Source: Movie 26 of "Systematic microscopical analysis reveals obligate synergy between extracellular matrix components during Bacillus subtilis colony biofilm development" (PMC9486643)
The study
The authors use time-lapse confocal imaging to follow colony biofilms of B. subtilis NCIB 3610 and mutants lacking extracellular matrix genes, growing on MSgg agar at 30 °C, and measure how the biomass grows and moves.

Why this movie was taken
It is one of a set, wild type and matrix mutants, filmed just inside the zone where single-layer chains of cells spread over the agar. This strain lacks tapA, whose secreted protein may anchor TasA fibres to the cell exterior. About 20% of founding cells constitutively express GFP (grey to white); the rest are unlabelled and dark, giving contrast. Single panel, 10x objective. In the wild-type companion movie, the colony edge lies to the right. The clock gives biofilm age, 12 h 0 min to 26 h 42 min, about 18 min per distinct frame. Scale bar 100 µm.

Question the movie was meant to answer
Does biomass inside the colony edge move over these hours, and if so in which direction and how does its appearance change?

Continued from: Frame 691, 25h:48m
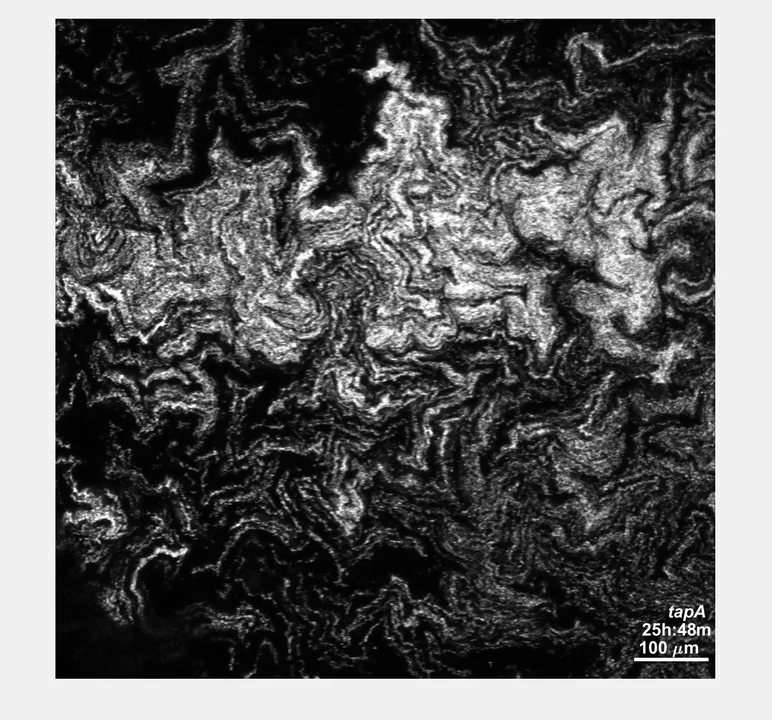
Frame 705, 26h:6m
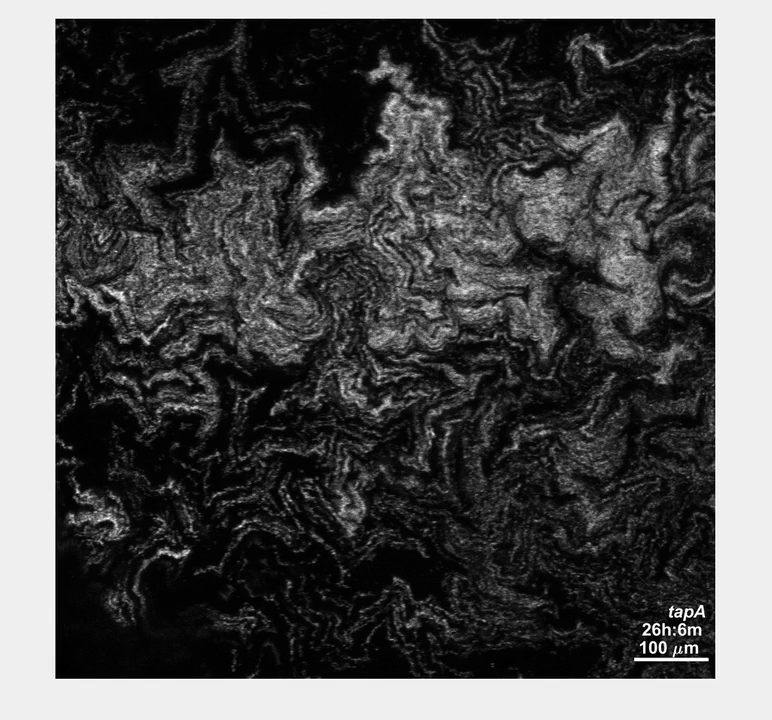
The *tapA* biomass advances a little farther than in the previous step while holding its form. The hooked bundle at lower left and the left labelled peak move about 3.5 µm toward the presumed edge in 18 minutes and the lobes nearest the edge about 2 µm. The whole sheet also shifts almost 2 µm toward the bottom of the field, so the extra movement is probably drift. Inner chains still gain about 1 µm on outer chains, as in earlier steps, so slow compression continues. The stacked lobes, the pleats between them and the fine zigzags keep their outlines and neighbours, with no visible slipping or new buckling. Without TapA the sheet is probably held by exopolysaccharide, entanglement and crowding.

The GFP-labelled lineages dim by about a third, and nearly evenly: the stacks, the left patch, the cluster and the hooked bundle at lower left all lose similar fractions, and strands stay as sharp as before. An even loss without blurring, shared by the *sipW* mutant filmed in the same series, points to excitation or detection as the cause. It does not imply loss of cells or GFP.

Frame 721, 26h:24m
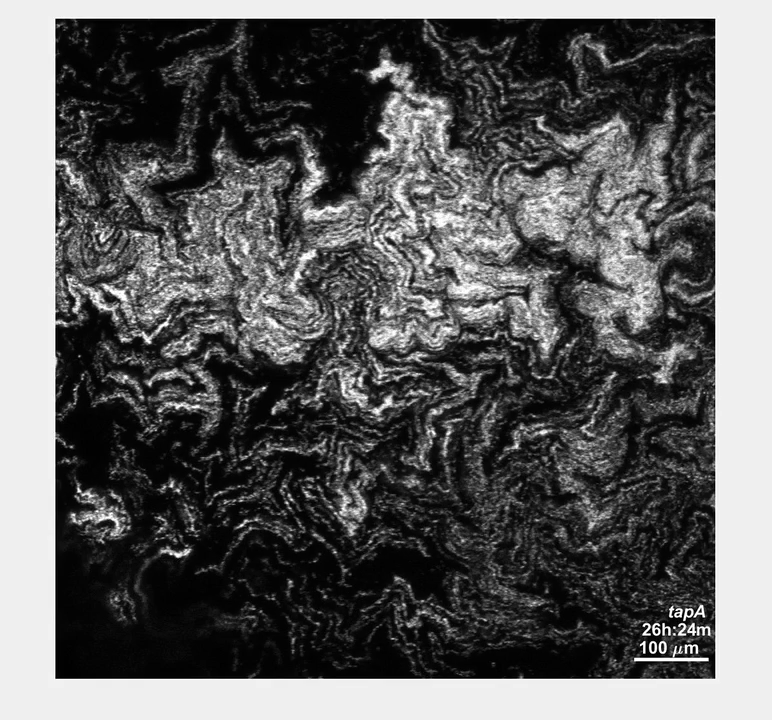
The *tapA* biomass creeps outward again at its usual pace. The hooked bundle at lower left and the left labelled peak advance about 2 µm in 18 minutes and the lobes nearest the edge about 1 µm, while the whole sheet moves back about 1 µm toward the top of the field, as drift would. The stacked lobes, the pleats between them and the fine zigzags keep their outlines and neighbours, with no slipping or new buckling. The slow push therefore persists, with compression of about 0.4% per hour taken up without visible rearrangement.

The GFP-labelled lineages brighten by about half across most of the sheet, together with the *sipW* mutant filmed in the same series, so the gain is an acquisition effect. The hooked bundle at the inner lower left does not share it and fades relative to everything around it, while the labelled cluster just above brightens. Over recent frames the hook has changed out of step with the stacks, so a separate, wavering focus at that inner corner probably overlies the shared signal. Local thickening or tilt could place the corner near the focal limit, but neither is shown.

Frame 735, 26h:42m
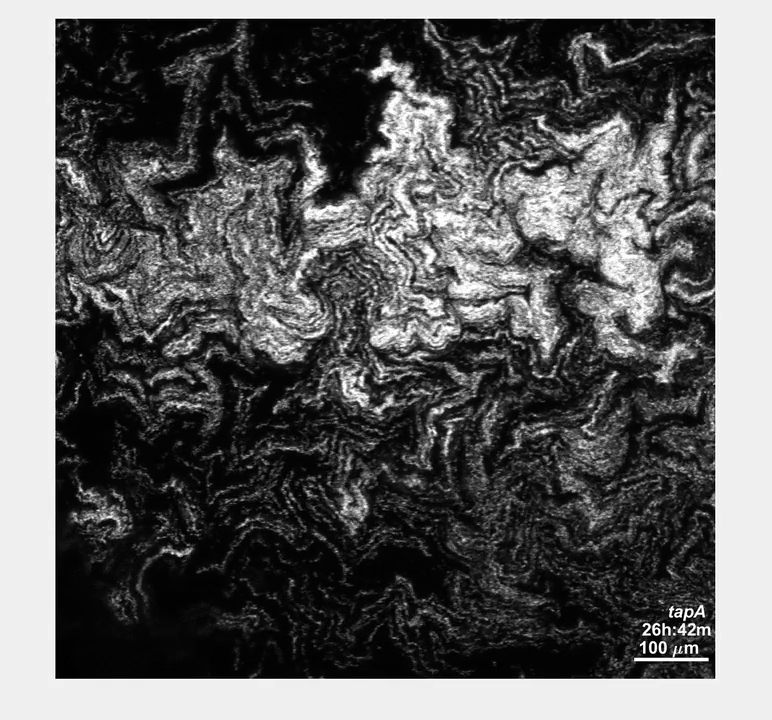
The *tapA* biomass ends the movie as a cohesive folded sheet that is still creeping outward. In the last 18 minutes the hooked bundle at lower left and the left labelled peak advance about 2 µm and the lobes nearest the edge about 1 µm. Lobes, pleats and zigzags keep their outlines and neighbours, with no slipping or new buckling.

The GFP-labelled stacks near that edge brighten for a second frame running, while the left patch and the cluster above the hooked bundle dim. The *sipW* mutant filmed in the same series also brightens for a second frame, so the broken alternation still fits a shared acquisition signal; the opposite change on the inner side adds uneven focus or tilt. Neither is evidence of growth.

Across the movie, the outer chains first ran ahead of the inner ones, then the chains buckled and overrode one another. From about 16 h the inner biomass gained on the outer at a nearly constant 0.4-0.5% per hour. The fastest movement, at about 17-19.5 h, was mostly shared by the whole field and may contain much drift. Without TapA, growth probably still generated enough push, and the mass enough cohesion, for this movement.

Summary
*B. subtilis* cells stay joined after division, so elongating chains lie side by side and cannot slide freely; growth therefore bends them or pushes the mass. Without TapA, chaining and cohesion persist, probably through exopolysaccharide, entanglement and crowding. At 12 h, parallel GFP-labelled bundles already formed zigzags. Until about 14 h the outer bundles ran outward ahead of the inner ones. Hairpins tightened and, by 16 h, rounded lobes cut across neighbouring strands, probably as compressed chains overrode one another. From about 16 h inner biomass gained on outer biomass at a nearly constant 0.4-0.5% per hour, while new folding nearly stopped. The whole field moved fastest at about 17-19.5 h, partly in jumps shared by every landmark, then crept on until 26 h 42 min.

The late creep is measurable even in single 18-minute steps. From 24 h 36 min to 26 h 42 min the hook and left peak advanced about 14-16 µm and the outer lobes and peaks about 7-8 µm. The *sipW* mutant filmed in the same series brightens and dims largely at the same clock times, so the stepwise brightness swings are mainly acquisition, not growth.

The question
Yes: the biomass inside the edge moves, mainly toward the right, the presumed outward direction. Between 12 h and 26 h 42 min the hook advances about 95 µm and the left peak about 78 µm. Its appearance changes from resolved, parallel zigzag strands to denser, grainier patches with rounded lobes, whose layout then stays nearly fixed.

The movie answers clearly that displacement occurs and how the pattern changes, but only partly what causes it. The edge is out of view, drift cannot be excluded, one plane cannot measure thickness, and the imaged interface is not certain. Without wild type alongside, TapA's contribution cannot be judged. The *sipW* mutant, lacking the peptidase that cleaves the signal peptides of TasA and TapA [PMC4551309], also moves the same way with inner biomass ahead.

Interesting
1. Inner biomass outpaces outer biomass. From 20 h 6 min to 26 h 42 min, the hook and left peak advance about 37-47 µm, the outer lobes and peaks about 19-21 µm. The shortening is even, runs along the outward direction, and is nearly absent across it. Growth farther inside may be compressing the sheet. I am confident of the gradient, less of its cause: *sipW* compresses at almost the same rate, so agar deformation or an instrument effect common to that series remains possible. Beads fixed in the agar would separate these, and z-stacks would test for thickening.

2. Labelled and unlabelled lineages fold together but hardly mix, and the pattern largely set by 20 h persists. Early buckling may fix clonal neighbourhoods for hours. I am fairly confident of the persistence, less so of its cause. Two-colour founders in strains lacking *tapA*, exopolysaccharide or chaining would show what preserves it.

3. The inner lower-left corner, including the foot of the hook, darkens from about 19 h, mostly by 22 h, and never recovers, unlike the fluctuating stacks. Thickening biomass could have moved labelled chains out of focus, or reduced GFP there could reflect local physiology. Confidence in a biological cause is low, since tilt would look similar. Z-stacks with a viability stain and a second constitutive reporter would separate these.

